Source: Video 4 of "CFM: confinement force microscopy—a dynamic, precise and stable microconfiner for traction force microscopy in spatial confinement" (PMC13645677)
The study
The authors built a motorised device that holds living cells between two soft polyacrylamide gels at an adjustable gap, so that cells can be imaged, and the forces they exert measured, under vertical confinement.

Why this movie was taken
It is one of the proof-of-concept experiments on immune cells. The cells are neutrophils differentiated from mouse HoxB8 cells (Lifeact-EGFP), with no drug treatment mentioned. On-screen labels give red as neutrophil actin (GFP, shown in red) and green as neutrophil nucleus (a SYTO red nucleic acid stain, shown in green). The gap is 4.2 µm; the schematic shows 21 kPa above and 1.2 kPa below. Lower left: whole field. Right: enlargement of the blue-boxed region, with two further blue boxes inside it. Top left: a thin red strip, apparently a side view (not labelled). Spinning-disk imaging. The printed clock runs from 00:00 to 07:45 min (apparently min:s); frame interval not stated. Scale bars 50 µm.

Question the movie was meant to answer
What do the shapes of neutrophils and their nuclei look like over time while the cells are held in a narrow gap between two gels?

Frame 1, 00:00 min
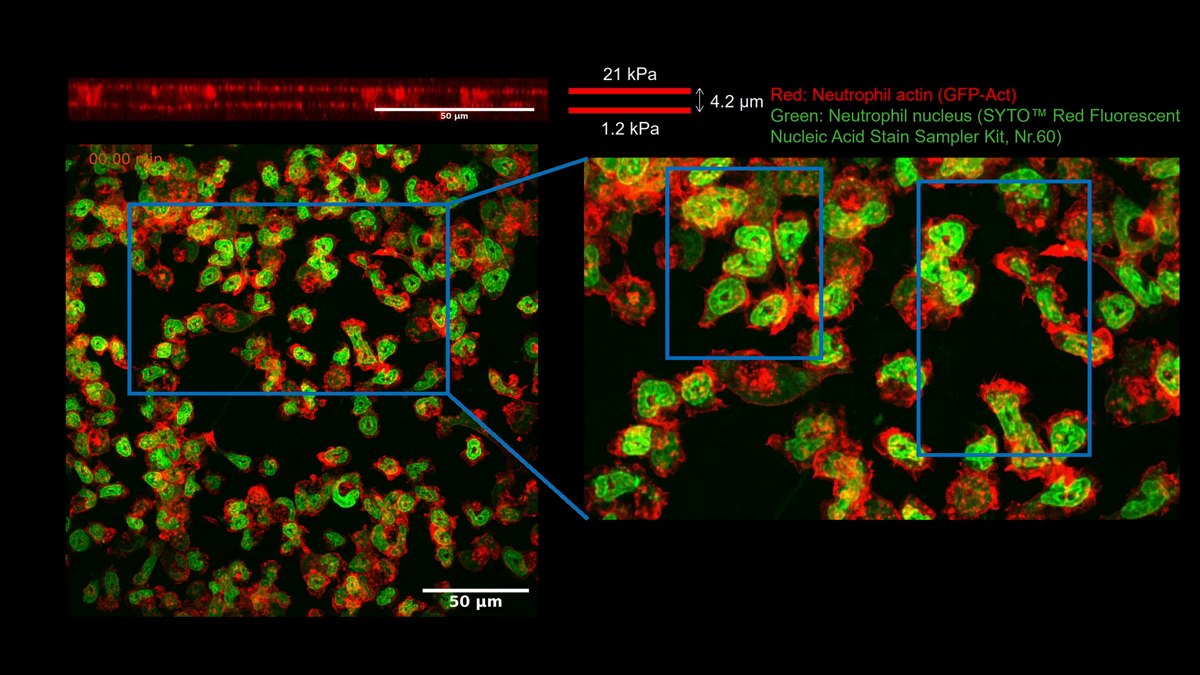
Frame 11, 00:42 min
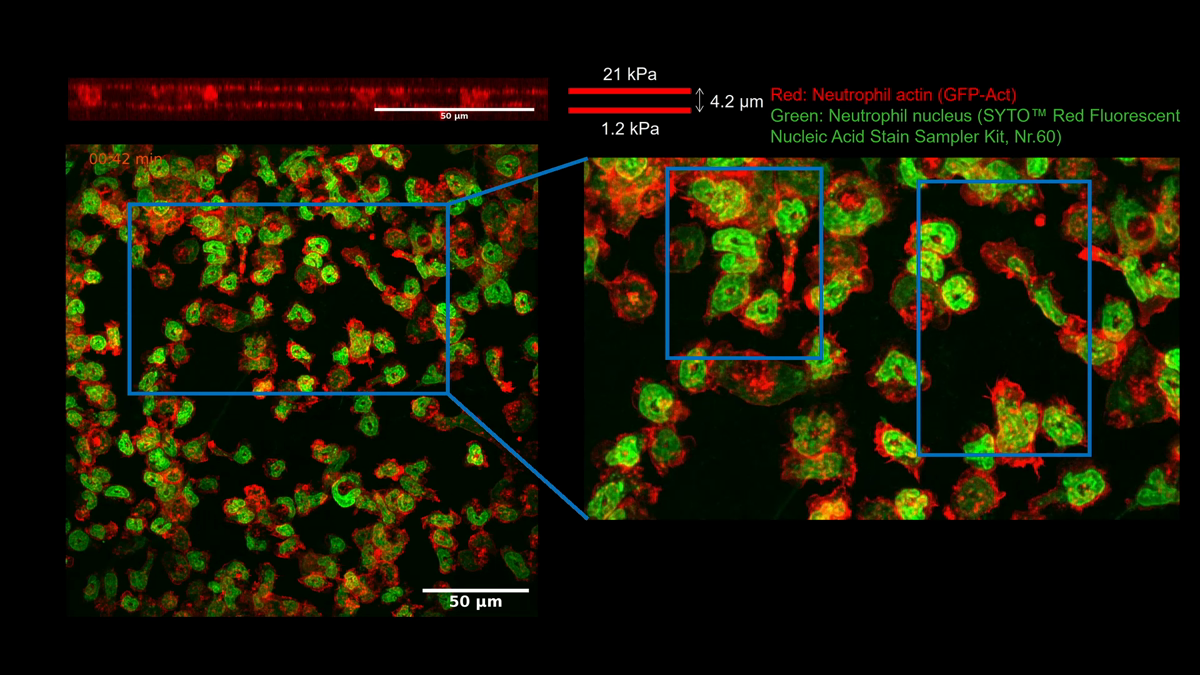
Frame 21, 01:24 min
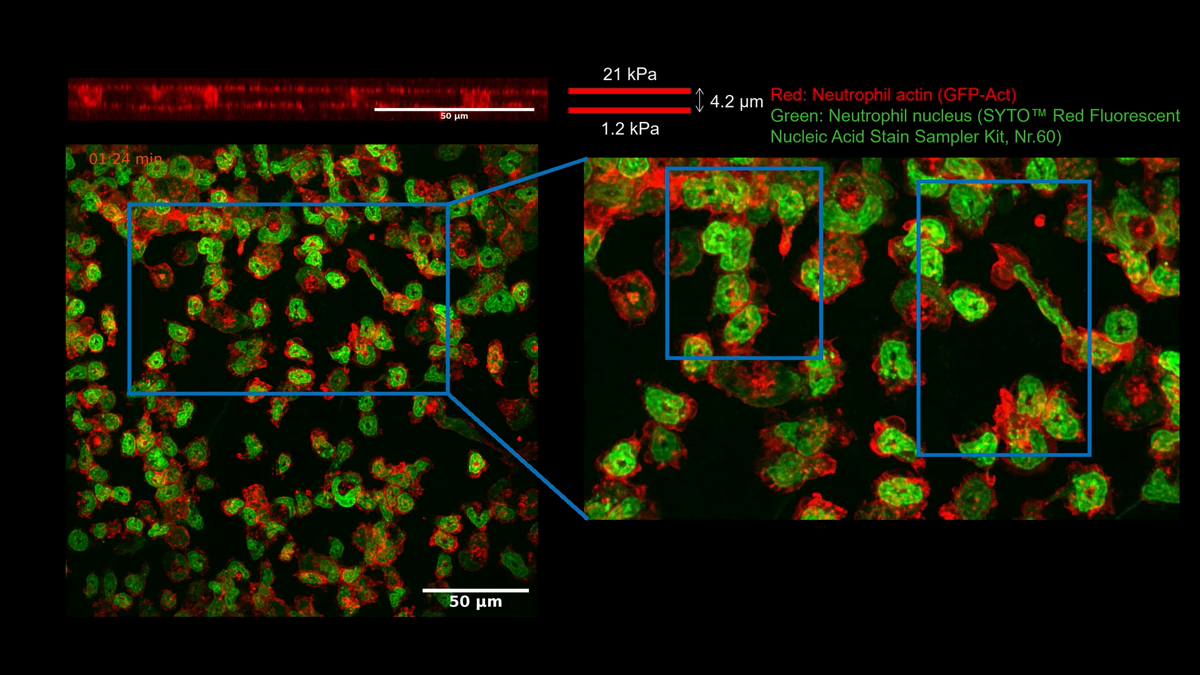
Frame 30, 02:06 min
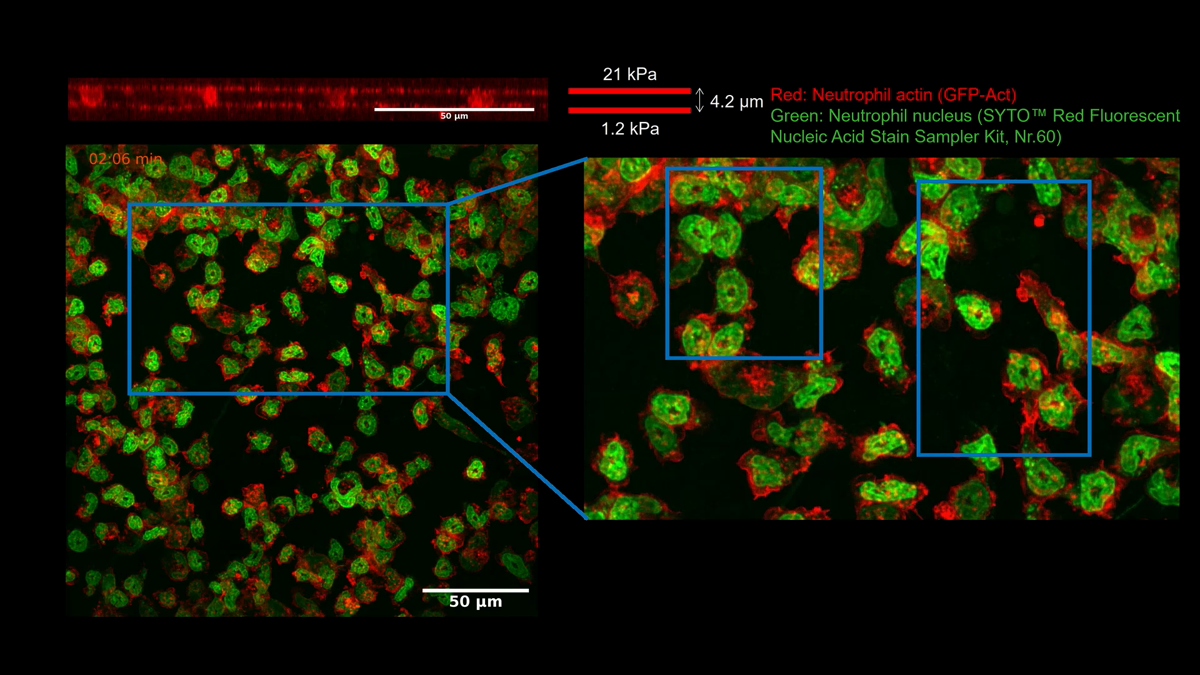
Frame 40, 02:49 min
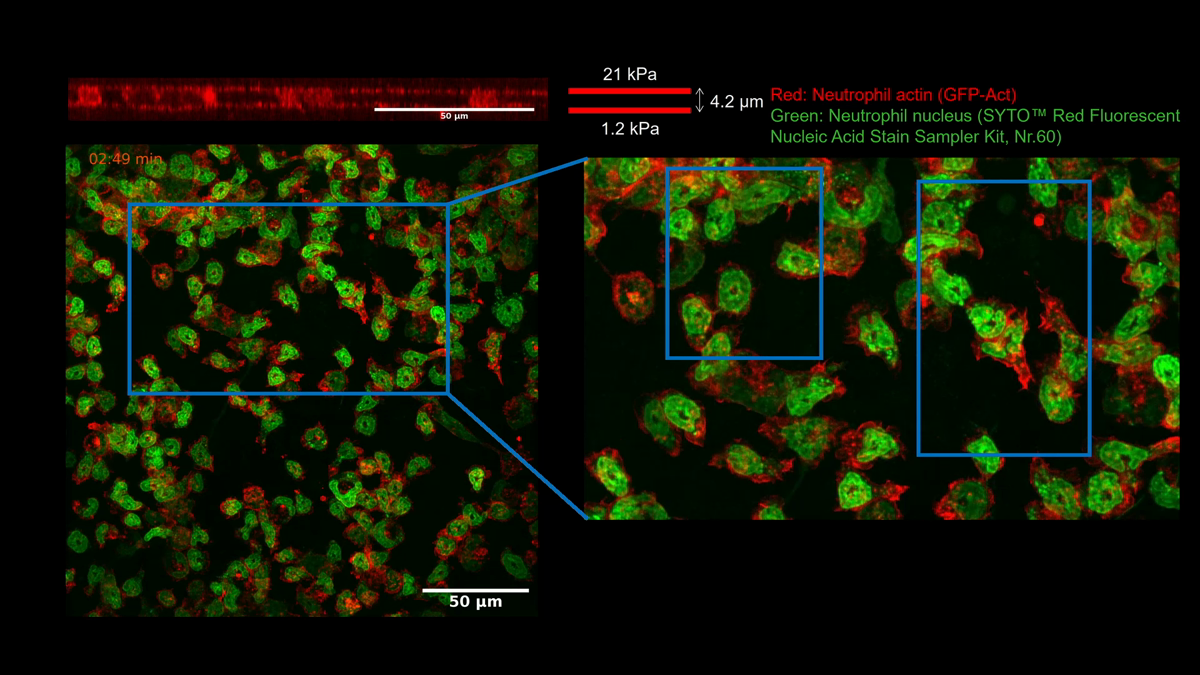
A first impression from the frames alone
A compact central Lifeact focus marks neutrophils that do not migrate. Frames: in the wide cell, scattered Lifeact puncta at 00:00-01:24 gather into one focus by about 02:49. This focus lies in or beside the concave side of a dim, crescent-like SYTO outline and persists to the end. The round cell at the left also keeps a central spot throughout, and a broad upper-group cell has one at about 04:56-06:00. All three hardly move while neighbours travel 10 µm or more. Established: confined leukocytes can form WASp/Arp2/3-dependent actin patches that push against compressive load, and podosome-like or centrosomal actin pools also exist. Inference: central actin that pushes on the gels or grips them may be an alternative state to front-rear polarity, with the nucleus displaced around it.

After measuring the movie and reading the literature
Some still, squeezed neutrophils hold actin beside nucleus
In one movie of white blood cells squeezed between two gels, five wide cells that stay put hold a cluster of actin dots in the hollow of a crescent- or ring-shaped nucleus, but bright actin spots were as common in moving cells as in still ones, and a similar central pool of actin is already known in squeezed immune cells.

What fails comes first. The first reader proposed that a central Lifeact focus marks neutrophils that do not migrate. In 94 short tracks from this movie, a lasting focus occurred in 27 of 43 moving tracks and 17 of 30 slow ones, and focus strength was unrelated to displacement (rho 0.12, p 0.26). Only local contrast was weakly lower in faster cells (rho -0.24, p 0.02), in two of four time windows. Tracks are not independent cells and may under-sample hollow nuclei, but they give no support to a marker. Some still cells have no lasting focus.

What remains is narrower. The movie holds 23 distinct images about 21 s apart and red falls about six-fold, so late frames can look falsely compact. The reader's three cells differ. The round cell keeps its focus in 23 of 23 images, but that focus is SYTO-positive and may be ingested or dead material. The crescent cell gathers scattered puncta: the share in one small disc rises from 0.12 to 0.26-0.28, beyond the 0.19 a display floor can produce, then loosens at frames 73-93 and returns. The upper cell's spot is transient.

Five hand-picked cells, the crescent cell included, hold Lifeact in the SYTO-free hollow of a crescent or ring nucleus. Three of the five are weakly stained, and most show many puncta. I found them on time-median maps, which favour still cells, so their immobility is partly selected; it was measured in two.

That is what is seen. Pushing, gripping, nuclear displacement and an alternative to polarity are untested: there is no axial position (strip registration failed), marker or force map. The unconfined nuclei are already doughnut-like, so actin need not make the hollow. I favour known structures: podosome-like clusters, as in Lifeact ER-Hoxb8 monocytes on soft gels, or the central pool of confined dendritic cells, which correlates negatively with speed. A WASP-dependent central network is also described in confined neutrophils.

Other movies do not settle it: 0 of 4 show it by eye in sampled frames, but none matches this gap and stain, and some cells in the unconfined movie were too bright to judge.

The source passages, Note 2 and Supplementary Fig. 1 concern nuclear shape and traction and do not mention it. Verdict: a real pattern in a few cells, a marker claim not supported, a new case of a known kind at most. The raw z-stack with lineage and podosome stains would decide.

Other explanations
1. Podosome-like cluster in a non-neutrophil or immature HoxB8 cell (about 0.40). For: several discrete puncta, breadth, dim SYTO in 3 of 5. Against: 2 of 5 are not dim; no lineage or podosome marker.
2. Compression-induced central pool (about 0.35). For: place, confinement, published inverse relation to speed. Against: focus strength is unrelated to displacement here.
3. Ingested or dying material, vesicles or autofluorescence (about 0.15; the favoured reading for the left round cell). For: SYTO-positive, unchanging. Against, for the crescent cell: SYTO-negative and rearranging.
4. Projection or display (about 0.10, with other causes): cortex may be more visible where no nucleus intervenes, and bleaching against a display floor imitates compaction. The floor accounts for the cells at (757,375) and (1140,390), not for the crescent cell at frames 49-59. Projection was not tested: the side strip could not be registered (best correlation 0.30 at another row).

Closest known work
Nearest, PMC12307229 (opened, passages): LifeAct-eGFP dendritic cells from HoxB8 progenitors, vertical confinement 3-8 µm, circular central actin pool, more frequent at lower height, negatively correlated with speed, also in T cells. Same: reporter, geometry, place. Different: cell type, and the cells migrate. Left as new: puncta in crescent-nucleus hollows of a few still HoxB8-derived cells, in one case gathering and loosening over minutes; description only.
PMC12889812 (opened, passages): Cdc42/WASP central actin in migrating zebrafish neutrophils and confined PLB-985 cells. Different: migrating, actin ahead of the nucleus.
PMC9189428 (opened, passages): Lifeact-EGFP ER-Hoxb8 monocytes with podosome puncta on 3 kPa polyacrylamide. Different: unconfined, LPS-treated.
PMC4796365 (abstract only): perinuclear Arp2/3 actin in dendritic cells. PMC12457651 (abstract only): centrosomal actin in T cells.

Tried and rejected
Focus strength as a marker of immobility: no correlation. Compaction as pure display floor: rejected for the crescent cell in mid-movie, not for (757,375) or (1140,390). Side-strip registration: failed (a check returned nothing). Bleed-through for the left cell's green: not supported. Literature report in non-migrating HoxB8 neutrophils: none among results. Not possible with the movie: lineage, podosome, WASp or centrosome stains, axial position, forces under the focus, gap-height series. Not done: a blind count of all hollow-nucleus cells, moving and still.

